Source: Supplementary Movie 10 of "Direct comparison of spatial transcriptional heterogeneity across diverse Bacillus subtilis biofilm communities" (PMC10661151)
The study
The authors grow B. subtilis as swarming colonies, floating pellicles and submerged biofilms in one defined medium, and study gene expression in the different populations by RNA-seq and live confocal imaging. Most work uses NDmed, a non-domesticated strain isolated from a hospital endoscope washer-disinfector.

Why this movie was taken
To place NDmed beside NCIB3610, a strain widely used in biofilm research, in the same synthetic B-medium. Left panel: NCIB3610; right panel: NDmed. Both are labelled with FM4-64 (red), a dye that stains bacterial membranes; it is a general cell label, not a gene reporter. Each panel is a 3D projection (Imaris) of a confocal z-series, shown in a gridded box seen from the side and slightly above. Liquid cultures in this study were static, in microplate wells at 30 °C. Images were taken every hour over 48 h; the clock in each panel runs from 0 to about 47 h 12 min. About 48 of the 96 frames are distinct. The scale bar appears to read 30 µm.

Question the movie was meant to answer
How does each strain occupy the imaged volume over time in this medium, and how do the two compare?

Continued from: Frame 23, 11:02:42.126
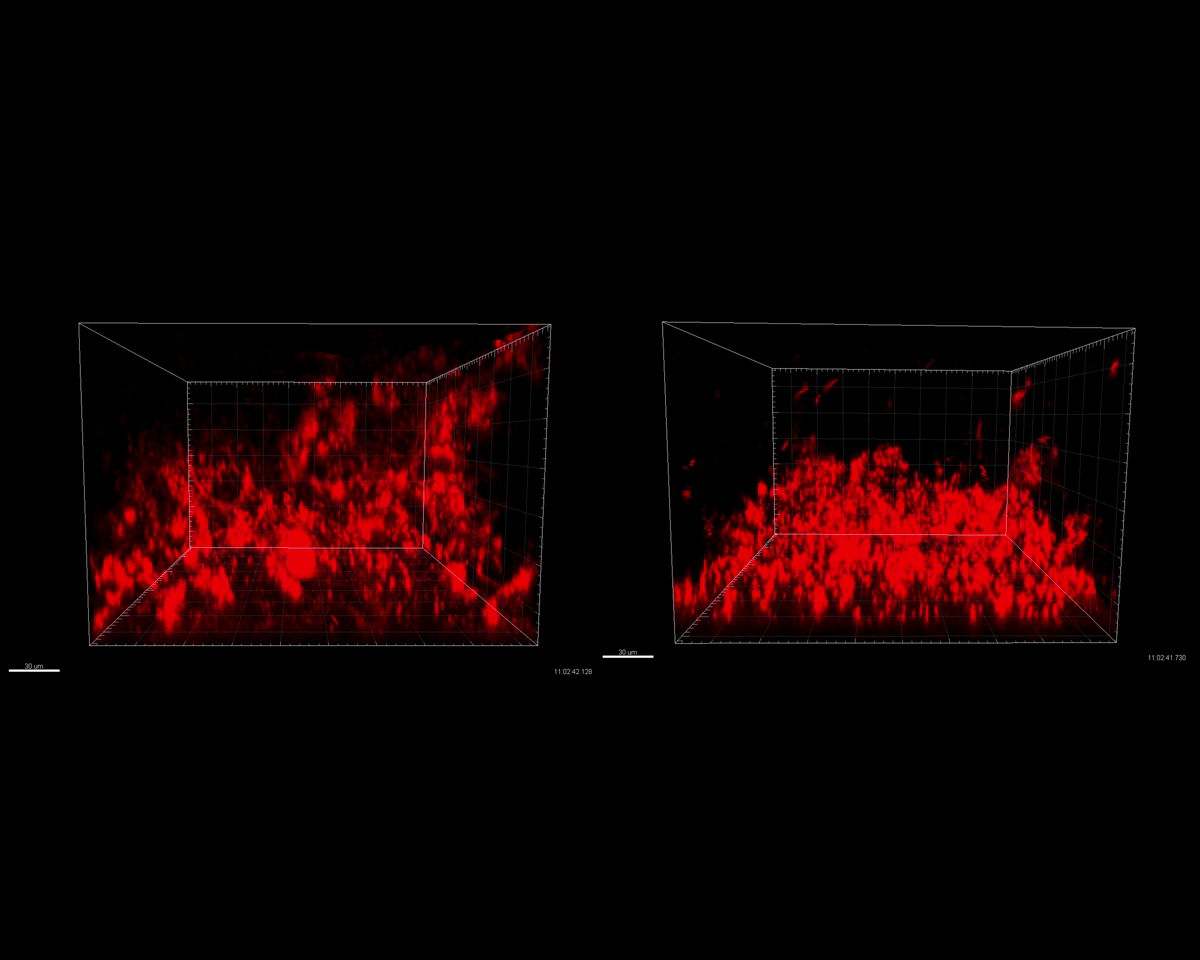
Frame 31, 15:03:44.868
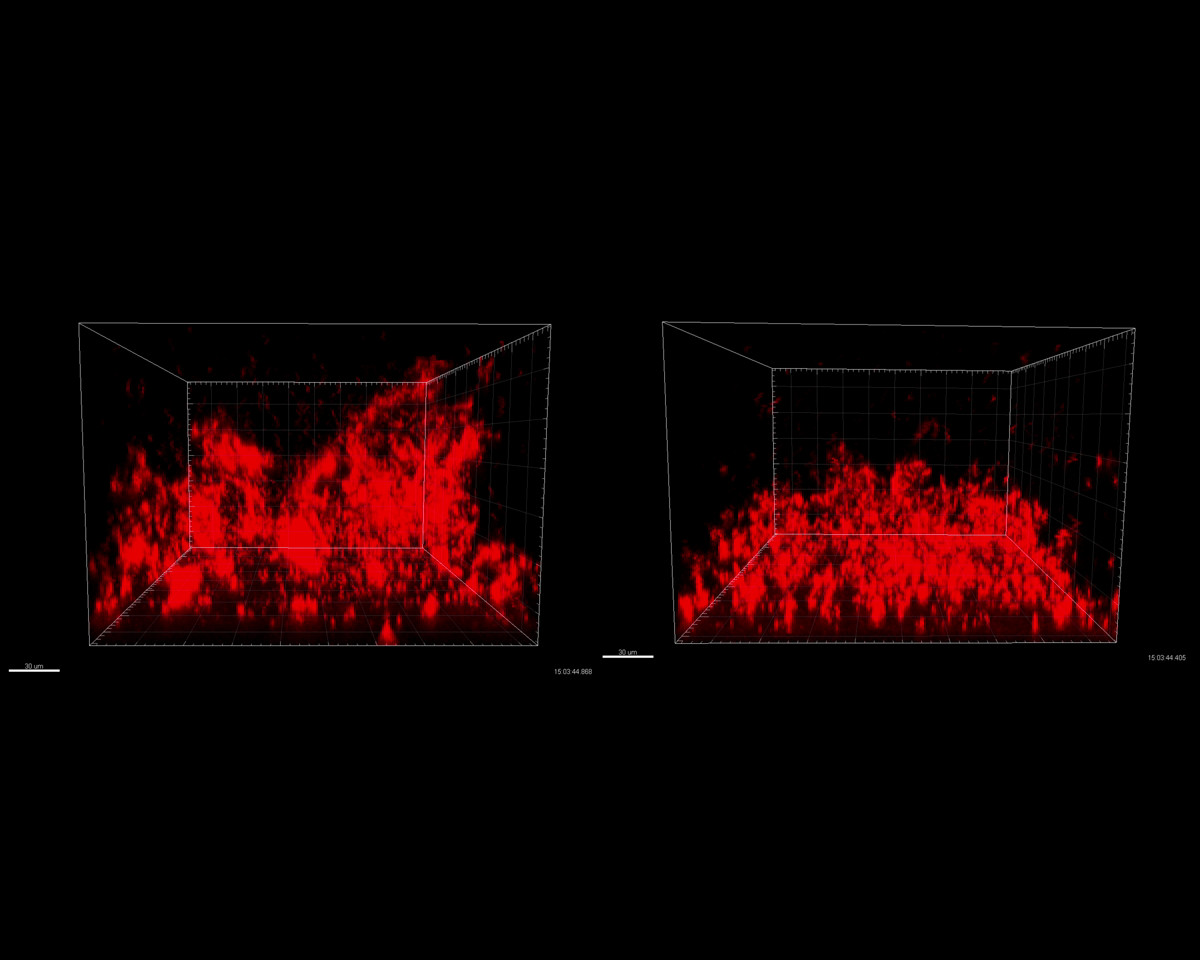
NCIB3610 is turning its shifting scaffold into a denser, more persistent mass. Up to 12 h its upper clumps are still rearranging, but by 13 h the chains have gathered into a curved band enclosing an open space. That fold keeps its shape and position through 14 h, while the floor hardly shifts and the mesh inside and below it fills in. Division within entangled chains probably supplies much of this gain. Matrix may help hold the fold, though FM4-64 cannot show it. In the last hour biomass rises by tens of micrometres on the opposite side, the fold changes outline, and new clumps cross the front edge. NCIB3610's floor moves back, and NDmed's sideways, by about 25–30 µm in that same hour, so much of this sudden biomass was probably carried in with a shift of the imaged field rather than built or lifted on the spot.

NDmed has nearly levelled off, with similar height and coverage throughout and only small tufts changing, even as fresh ground enters in the last hour. Oxygen or nutrient limitation, or growth balanced by cell loss, could explain this; packing inside the layer may also continue unseen in this projection. NCIB3610 is now the taller but more uneven population.

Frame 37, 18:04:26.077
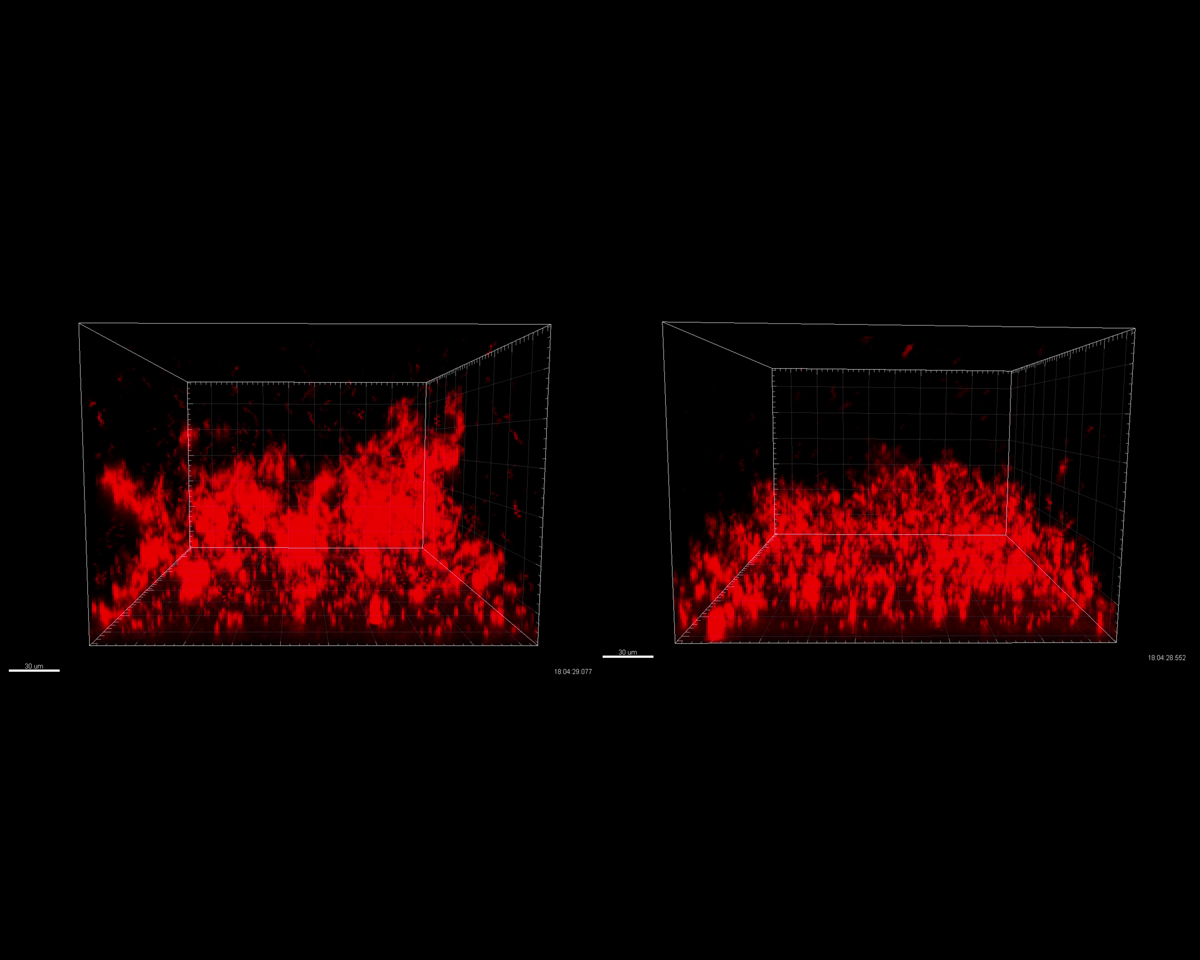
NCIB3610's scaffold is becoming a more compact mass. The tall fold's crest sinks while the open space beneath it closes, which fits sagging and folding as well as division inside the tangle. Part of this is only apparent up to 17 h, because both wells' floors shift by about 20 µm over those two hours; between 17 and 18 h NCIB3610 hardly moves and the crest still drops slightly, so some sagging or loss of chains is probably real. The mass that rose abruptly by 15 h moves with the floor, and its internal gap narrows gradually, so it appears lodged, perhaps held by entanglement or matrix. At the outer edge, a lobe appears faintly at 16 h, is dense by 17 h and joins the lower clusters by 18 h; it enters from the side that the shift brings into view, so it was probably already there.

Small clusters also spread over NCIB3610's sparse front floor, most clearly in the last, nearly still hour, while more tiny specks appear in the liquid above from 16 h. The specks may be cells released from the biofilm or arriving from outside, and some could be seeding the floor.

NDmed keeps almost the same height and coverage, with tufts blending into a smoother top, supporting the plateau noted earlier.

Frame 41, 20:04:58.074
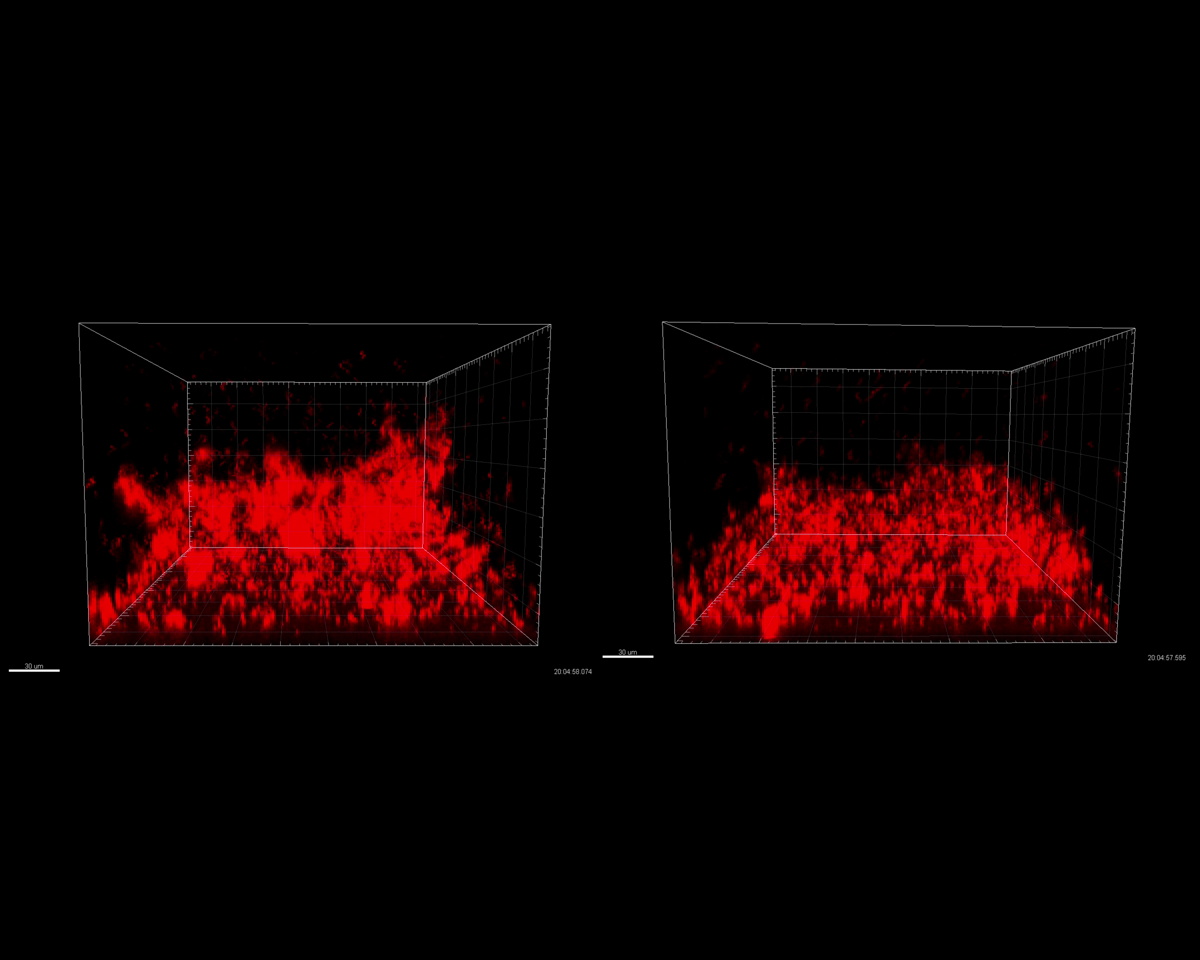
Both strains are mainly holding their established forms, with little clear net growth. Through 19 h their outlines barely change. By 20 h nearly all of NDmed's layer has moved sideways together by about 20 µm, intense front clump and back tufts alike. In the same hour NCIB3610's clusters move toward the back by the same distance. Two populations in separate wells would not slide equally by chance, so the imaged field has probably shifted, with the two volumes viewed from different sides. The clusters newly seen at NCIB3610's front edge therefore entered the volume rather than grew there in an hour, and the movement says nothing about how firmly either mat is attached.

NCIB3610's central tuft becomes denser and the gap beside it fills, while the fold's tips thin. Chain folding and some division may contribute, but material passing through the field would look similar. NDmed keeps its even height and coverage although new ground is in view, so its plateau extends beyond one patch.

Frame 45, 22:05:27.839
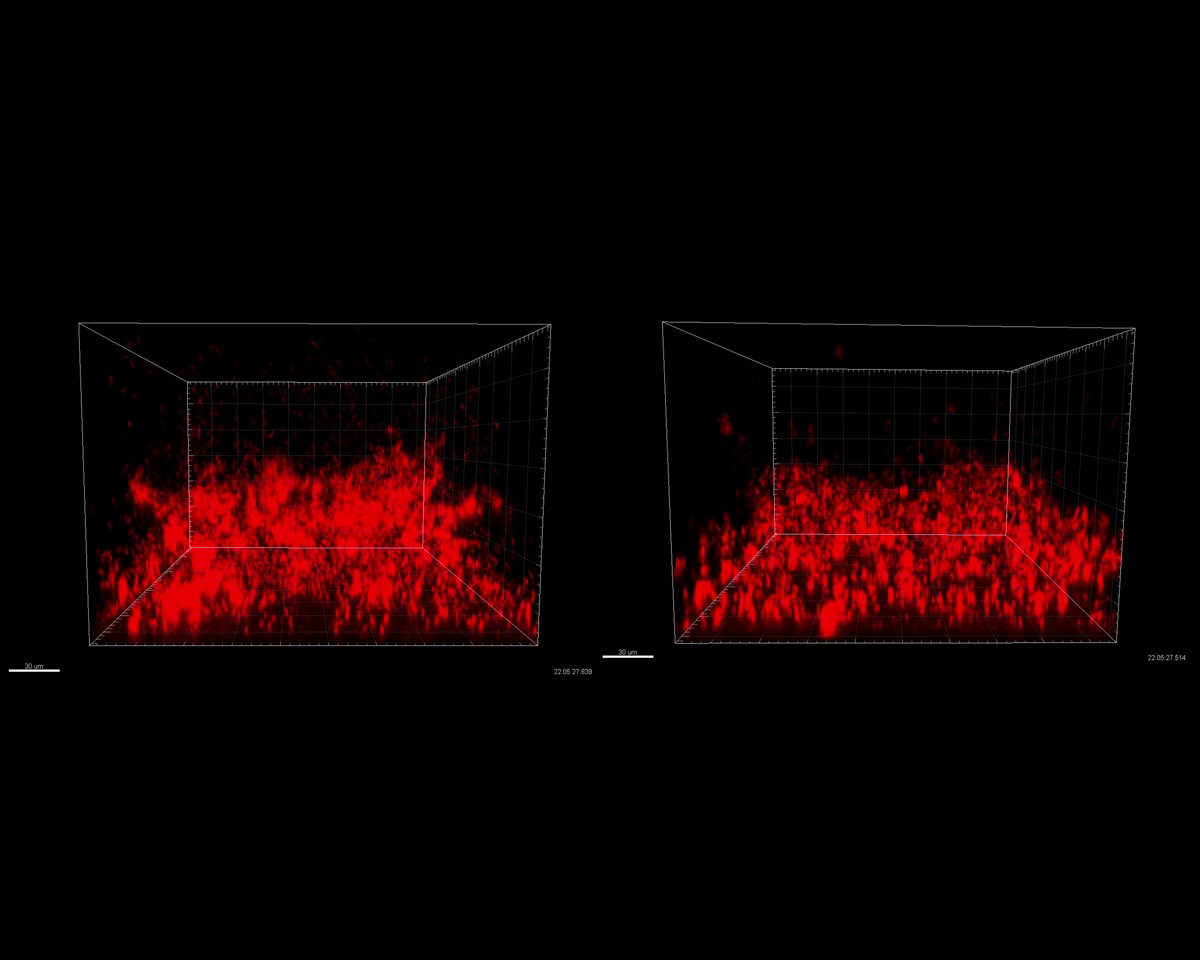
NCIB3610's tall fold is giving way to lower, more even growth in the imaged volume, but how much of this is the biofilm changing is uncertain. The crest sinks and its tips thin over both hours while the mass beneath stays continuous, which would fit sagging or shedding of chains. Yet its floor moves back by about 20 µm in the first hour and a few micrometres in the second, so tall material is also being carried toward the back boundary. The dense clump tens of micrometres wide that fills the front floor by 21 h and remains at 22 h is too much for one doubling, and probably came in across the front edge with that shift. Fine specks in the liquid above become more numerous by 22 h; they could be released from the thinning crest or arrive from outside.

NDmed holds its height. Its layer moves sideways by about 20 µm in the first hour and much less in the second, front clump and back landmarks together, matching NCIB3610 hour for hour, so this is again the field shifting rather than the mat. Its upper part looks more granular by 22 h, from cell loss or weaker staining. A few clumps now hang above it, but there is no sign of wholesale dispersal.

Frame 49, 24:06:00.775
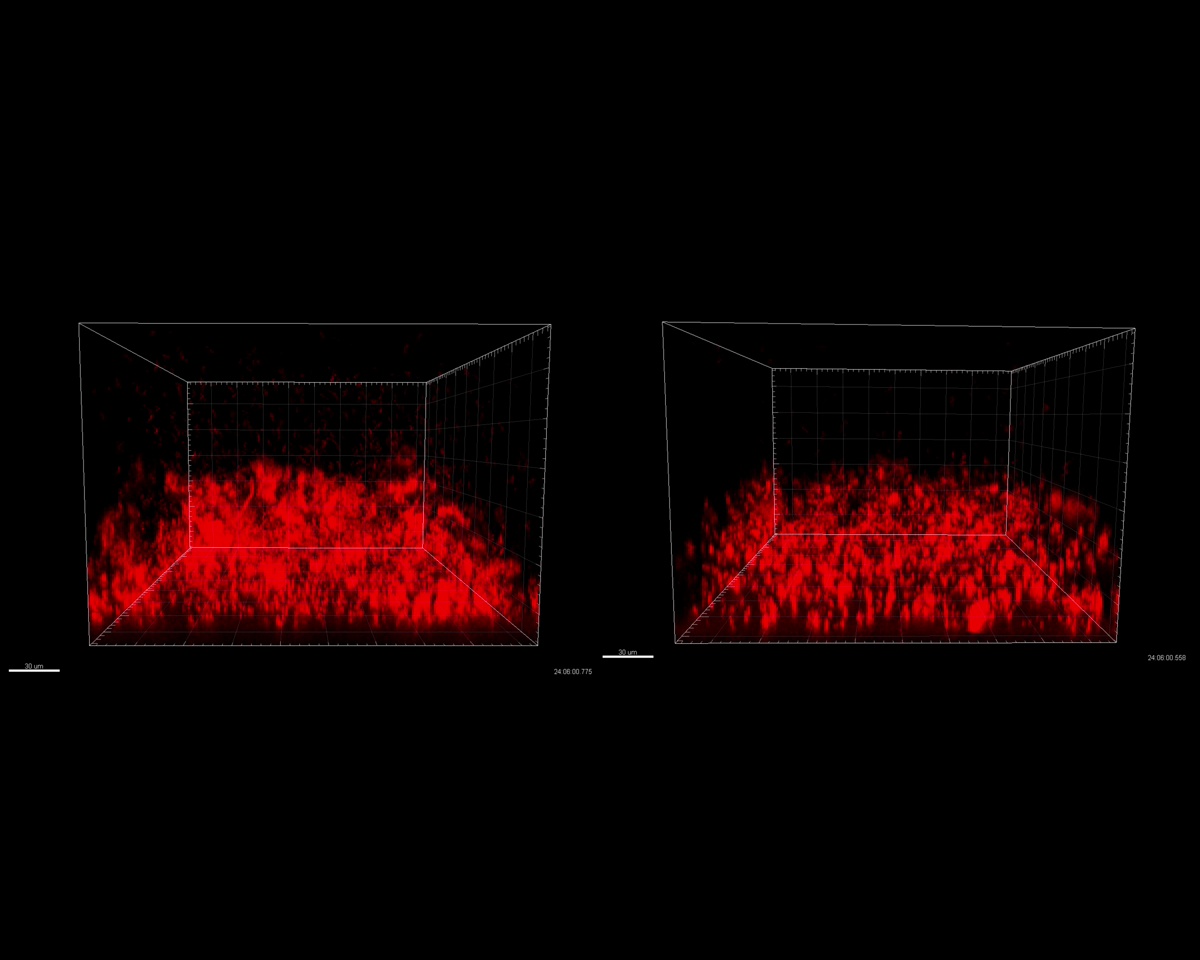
The NCIB3610 now in view forms a broad floor-covering biofilm. Growth reaches both sides of the front floor at 23 h, and by 24 h it forms an almost continuous band there, with the earlier dense clump no longer standing out. Over the same two hours the tall corner sinks and the outer lobes draw inward. But the floor also moves back by roughly 30 and then 35 µm, so more than a third of the imaged depth is fresh biofilm. The change from tall and patchy to broad and even therefore probably reflects moving onto a flatter, better-covered area at least as much as chains collapsing or dividing. It does show that NCIB3610 can cover the floor well within a day. Suspended specks persist, so exchange with the liquid continues.

NDmed holds its height and coverage while its front clump travels sideways by similar distances, with most of the layer moving alongside it. One front corner is thinner by 24 h, probably because new ground entered there. The liquid above clears of clumps; one may have settled onto the layer's edge at 23 h, so these clumps do not signal sustained dispersal.

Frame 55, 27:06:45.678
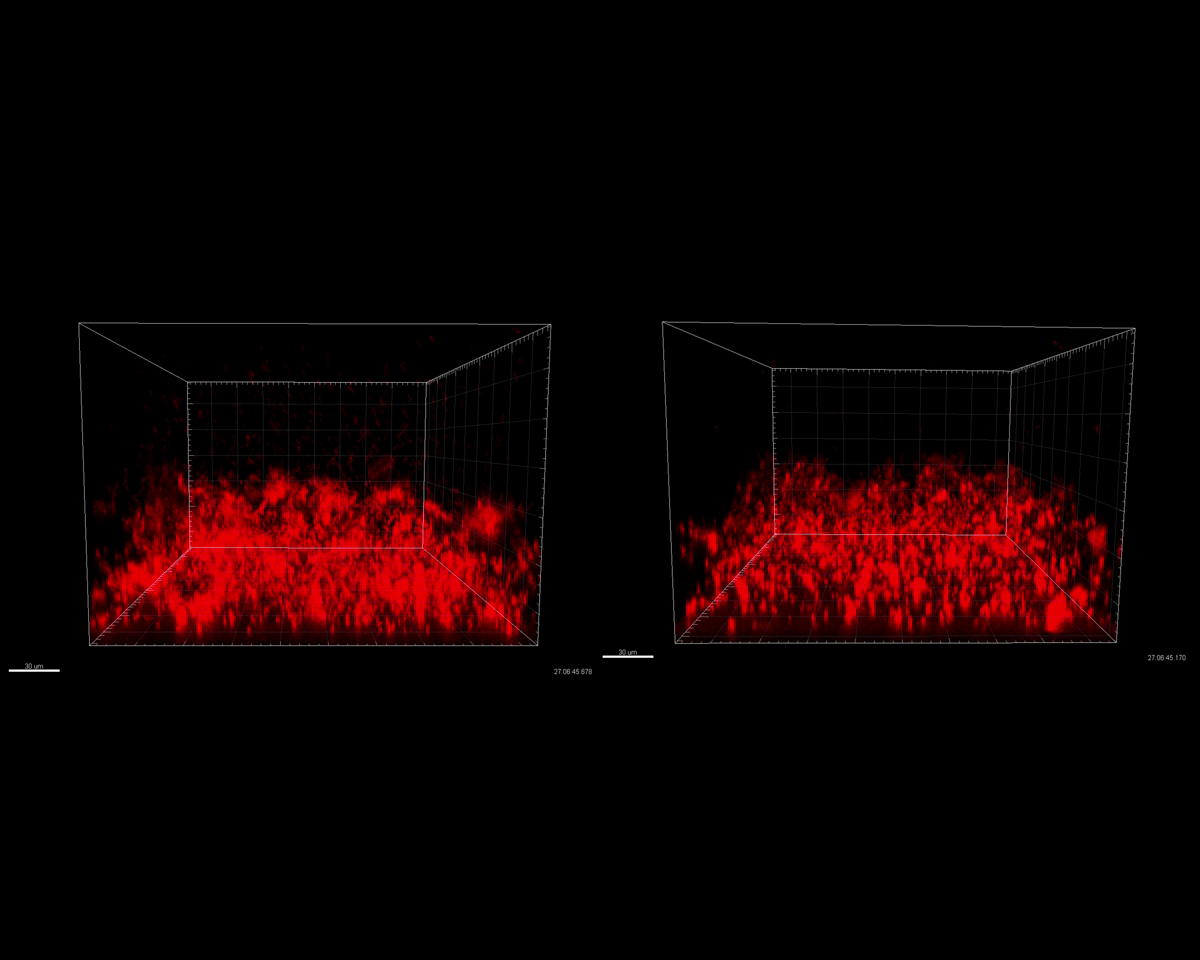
NCIB3610 keeps its broad cover but is still unevenly packed. Its back mass looks gappier near the top, while growth lower down stays dense. By 26 h a thick rim at the front surrounds a thinner patch of floor, and on the opposite side a tall clump that appeared faintly at 25 h is dense. Both floors shift again in these two hours, by about 10 and then 25–30 µm, so these are probably features of neighbouring biofilm carried into view rather than chains that bunched or a clump that formed within an hour. Suspended specks become fewer, through settling, departure or less release.

NDmed's layer moves sideways by the same distances, its front clump and back landmarks travelling together. The two mounds now on its top partly moved into view, so they are not clear evidence of growth. Between 26 and 27 h the movement stops in both wells at once and both strains barely change in outline, which suggests that net growth is slow and that much of the earlier hour-to-hour change came from the moving field.

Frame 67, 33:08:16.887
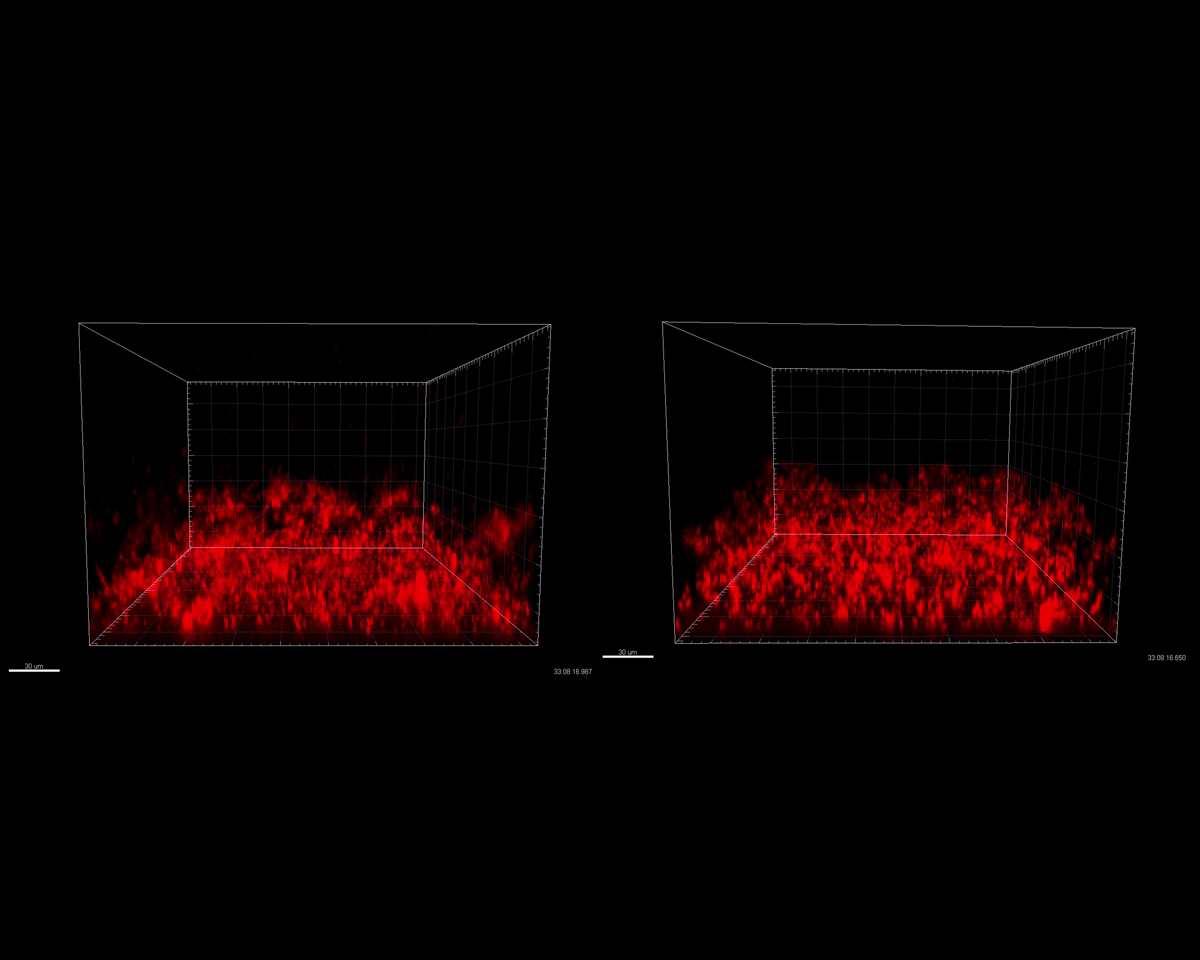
With the field now still, the same cells can be followed, and NCIB3610 is slowly losing stained biomass or stain within a nearly fixed framework. Over six hours its crest and outer clump hold their positions while the cover between them fades and becomes gappier, and a few dense clumps at the front stand out. The specks above it dwindle and are nearly gone by about 31 h, so the thinning does not look like a burst of dispersal, although swimmers could leave between hourly images. Nutrient-limited cells probably divide little now, and some may be lysing. In other work, starved biofilm cells also sporulate, but FM4-64 cannot show that here. Bleaching or dye depletion could also dim intact cells.

NDmed's cells keep their height and coverage, and lose only about a tenth of their stain against more than a quarter in NCIB3610, with the two top mounds flattening slightly. Its front clump and most intense spots stay in place, so its long plateau probably reflects slow turnover in an attached layer.

